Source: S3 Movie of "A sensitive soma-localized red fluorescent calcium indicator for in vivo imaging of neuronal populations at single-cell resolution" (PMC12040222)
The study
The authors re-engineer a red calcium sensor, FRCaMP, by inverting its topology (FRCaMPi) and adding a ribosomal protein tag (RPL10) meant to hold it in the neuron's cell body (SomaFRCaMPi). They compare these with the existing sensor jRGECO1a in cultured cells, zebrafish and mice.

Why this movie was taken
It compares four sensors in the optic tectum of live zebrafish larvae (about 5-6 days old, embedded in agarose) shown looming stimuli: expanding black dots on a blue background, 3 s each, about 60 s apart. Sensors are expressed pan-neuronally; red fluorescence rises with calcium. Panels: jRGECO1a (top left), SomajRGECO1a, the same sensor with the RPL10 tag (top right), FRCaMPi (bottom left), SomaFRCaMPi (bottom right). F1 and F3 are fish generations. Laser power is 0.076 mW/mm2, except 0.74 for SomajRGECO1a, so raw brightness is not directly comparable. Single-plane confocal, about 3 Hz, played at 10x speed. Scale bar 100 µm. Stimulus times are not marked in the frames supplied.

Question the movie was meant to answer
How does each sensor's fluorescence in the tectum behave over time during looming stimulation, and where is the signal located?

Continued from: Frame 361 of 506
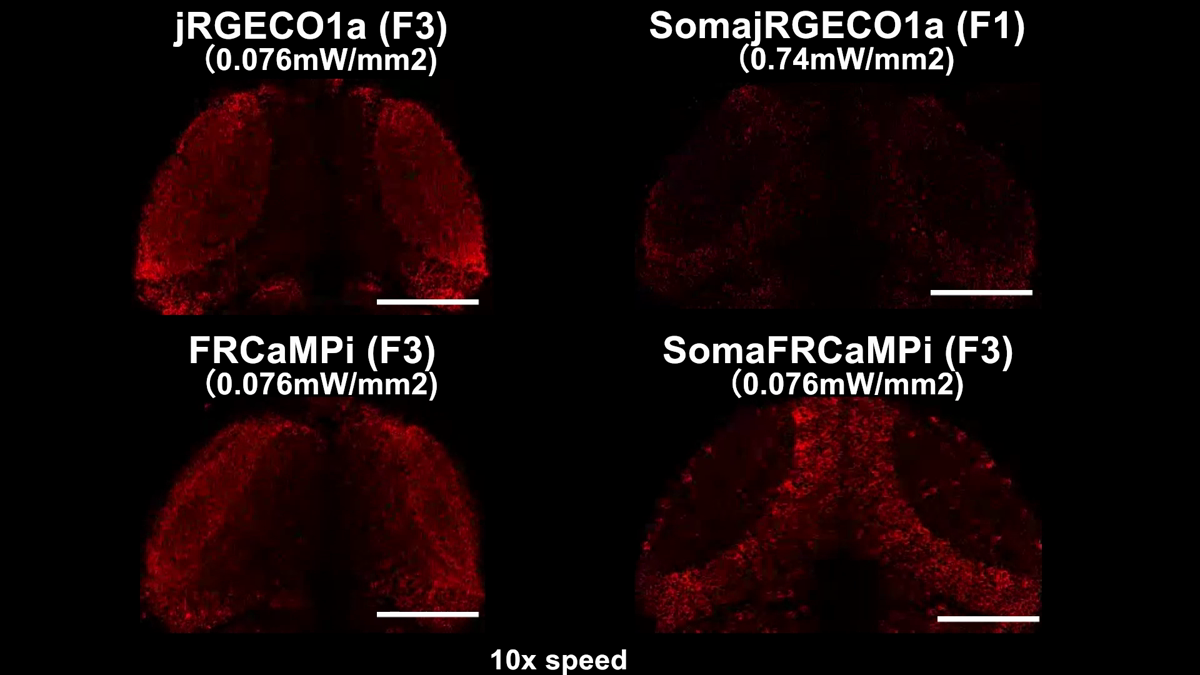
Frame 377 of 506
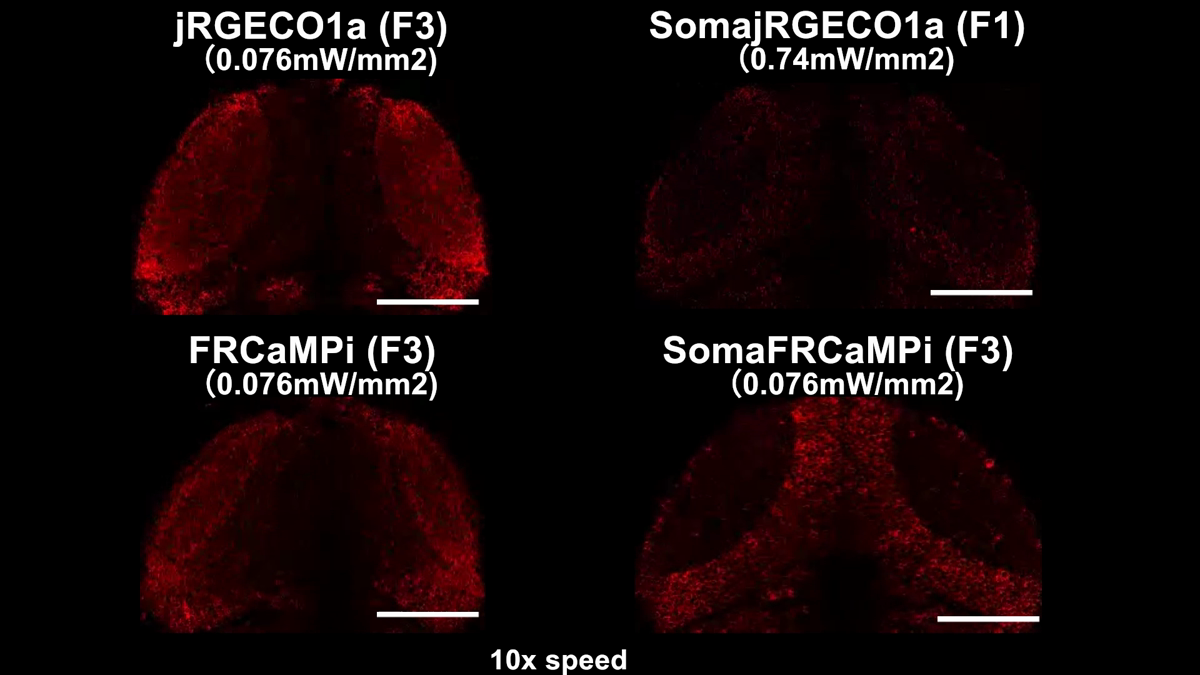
The tectum is returning toward rest after the second loom, with the cell bodies again last to do so. Over about 5 s, SomaFRCaMPi neurons along the midline band dim through their half-decay point, roughly 5 s after their peak, and many in the posterolateral arms stay visible beside a darkening neuropil. The same order followed the first loom and the band's outline holds, which supports a slow fall of the somatic signal, though continued firing could shape it.

The FRCaMPi neuropil fades back to its level before the loom in both lobes, so calcium has probably left most retinal axons and tectal dendrites. Its stripes vary in sharpness without the tissue moving.

In the jRGECO1a fish one lobe fires small fresh bursts near the end: its posterolateral neuropil rises by about a quarter and, about 1 s later, its anterior part by nearly a fifth, while the other lobe stays quiet. With no marker showing, spontaneous input or local tectal firing is the likely cause. SomajRGECO1a remains at rest.

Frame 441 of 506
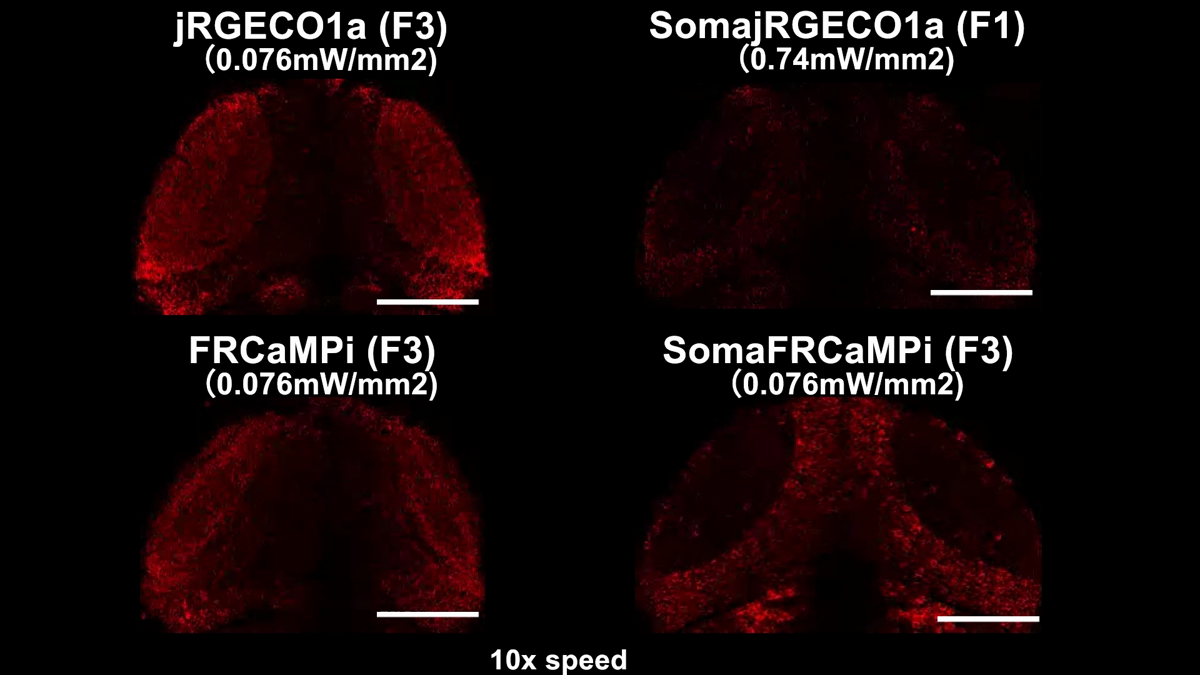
Cells just behind the tectum, rather than tectal neurons, show the strongest change as the system rests between looms. In the SomaFRCaMPi fish, clusters on both sides of the posterior midline begin to brighten in the same frame about 17 s in and more than double within about 2 s, with no looming marker showing. They lie behind the periventricular arms, so they are probably cerebellar. Zebrafish Purkinje cells are broadly active with tail and eye movements [PMC6374073], so a motor attempt could load such cells on both sides. Dim cells were already visible there and the tissue hardly moves, so calcium entry fits better than a change of focus.

The tectum is active earlier. SomaFRCaMPi midline cells return to rest over the first 5 to 10 s, then one posterolateral arm fires again with its lobe's neuropil about 9 s in. The recurring posterolateral FRCaMPi site brightens by about a third near 2 s and halves in under 2 s. In the jRGECO1a fish one anterior lobe flashes near 3 s, then both lateral neuropils flash together near 6 s, by up to half, and halve in 1 s. SomajRGECO1a shows no clear transient.

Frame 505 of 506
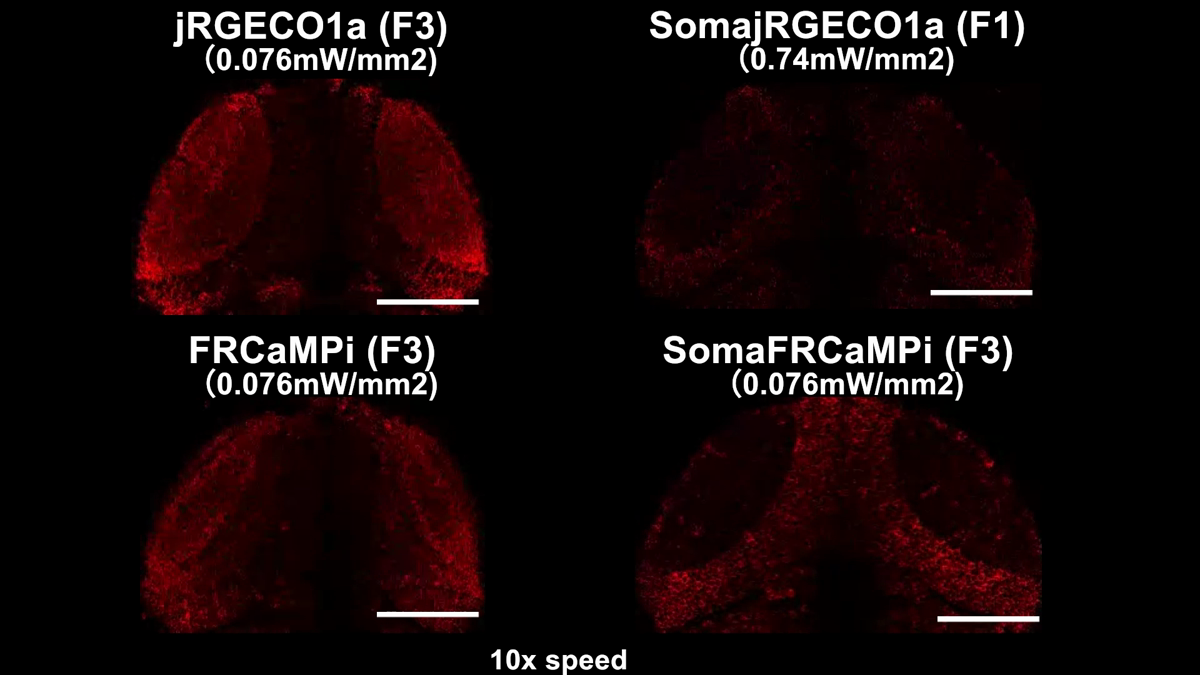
The cells behind the tectum in the SomaFRCaMPi fish are clearing their calcium, which makes real activity the best reading. Both clusters stay bright for roughly 3 to 4 s, with a slight second rise in one, pass half-decay at about 8 s and are near their starting level by about 15 s. The same cells fade in place. If they are cerebellar, they probably fired during a motor attempt, but no tail movement was recorded. Their decline is even slower than that of tectal somata after each loom.

The tectum itself keeps firing spontaneously. In the jRGECO1a fish both lateral neuropils flash together about 2 s in, one lobe by some 60% and the other by nearly a third, with faint periventricular signal beside the stronger lobe; that lobe flashes again near 18 s. The recurring FRCaMPi site rises weakly about 5 s in. Near 19 s the posterolateral SomaFRCaMPi arm that fired between the looms brightens again by about a fifth and is still raised at the end, beside a darker neuropil.

SomajRGECO1a shows no clear transient. No looming marker shows; at the earlier spacing, the next loom falls just after the movie ends.

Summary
Retinal axons excite tectal dendrites in the lateral neuropil, and tectal neurons fire from cell bodies in the periventricular layer. Untagged jRGECO1a and FRCaMPi mainly report the neuropil; SomaFRCaMPi reports somata beside a much darker neuropil. Before the first loom, the fish show brief local or paired bursts at different times. At the first loom (about 56 s) both jRGECO1a-based sensors brighten in one frame, and both FRCaMP-based sensors a frame later. jRGECO1a neuropil about doubles and halves its rise in 1.3 s; FRCaMPi neuropil doubles and takes 2 s; SomaFRCaMPi midline somata reach about 1.8 times rest and take nearly 6 s. The second loom (about 114 s) repeats this order, with the FRCaMP-based fish about 1.3 to 1.7 s later. SomajRGECO1a is dim but responds to both looms. Between looms, spontaneous bursts recur, and cells behind the SomaFRCaMPi tectum fire once.

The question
The movie answers location and relative time course, with limits. Untagged sensors light the neuropil (frames 1, 169, 347), and RPL10 moves the resting signal to periventricular somata. Retention is not absolute: at the looms SomaFRCaMPi neuropil about doubles from its low level, gaining roughly half as much light as the somata, and SomajRGECO1a neuropil gains about as much as its somata. Residual sensor in neurites and out-of-focus light cannot be separated. All four sensors report both looms; SomajRGECO1a does so weakly (somata up by 26 to 43%) despite tenfold more light. Decays run jRGECO1a-based, then FRCaMPi, then SomaFRCaMPi, but there is one fish per sensor, sampling is near 3 Hz, and the recordings may be misaligned. The brain barely moves, so focal shift explains little.

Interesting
1. SomaFRCaMPi somata outlast every other signal after both looms. Compartment probably contributes, because periventricular signal somewhat outlasts neuropil within the FRCaMPi fish at the first loom. Sensor or fish contributes too, because SomajRGECO1a somata recover in about 2 s. The order is fairly certain; the cause is not. Tagged and untagged versions in the same neurons, with electrical recording, would separate clearance, firing and the tag.

2. Particular groups fire again and again without a loom. One posterolateral FRCaMPi site brightens near 5, 19, 48, 77 and 127 s with a similar map each time, unlike the loom map; one SomaFRCaMPi arm fires near 81, 97, 135 and 165 s. These fit spontaneous tectal assemblies, which in other fish survive eye removal [PMC6021757]. The events are well supported; their origin is a guess. Darkness and eye removal would test it. Paired jRGECO1a flashes in both lobes may instead follow eye or body movements.

3. Cell clusters behind the SomaFRCaMPi tectum more than double on both sides from about 143 s, without a loom, and return by about 161 s. They may be cerebellar neurons active in a motor attempt. The activity is likely; identity and cause are guesses. Volumetric imaging with a brain atlas and tail tracking would test both.

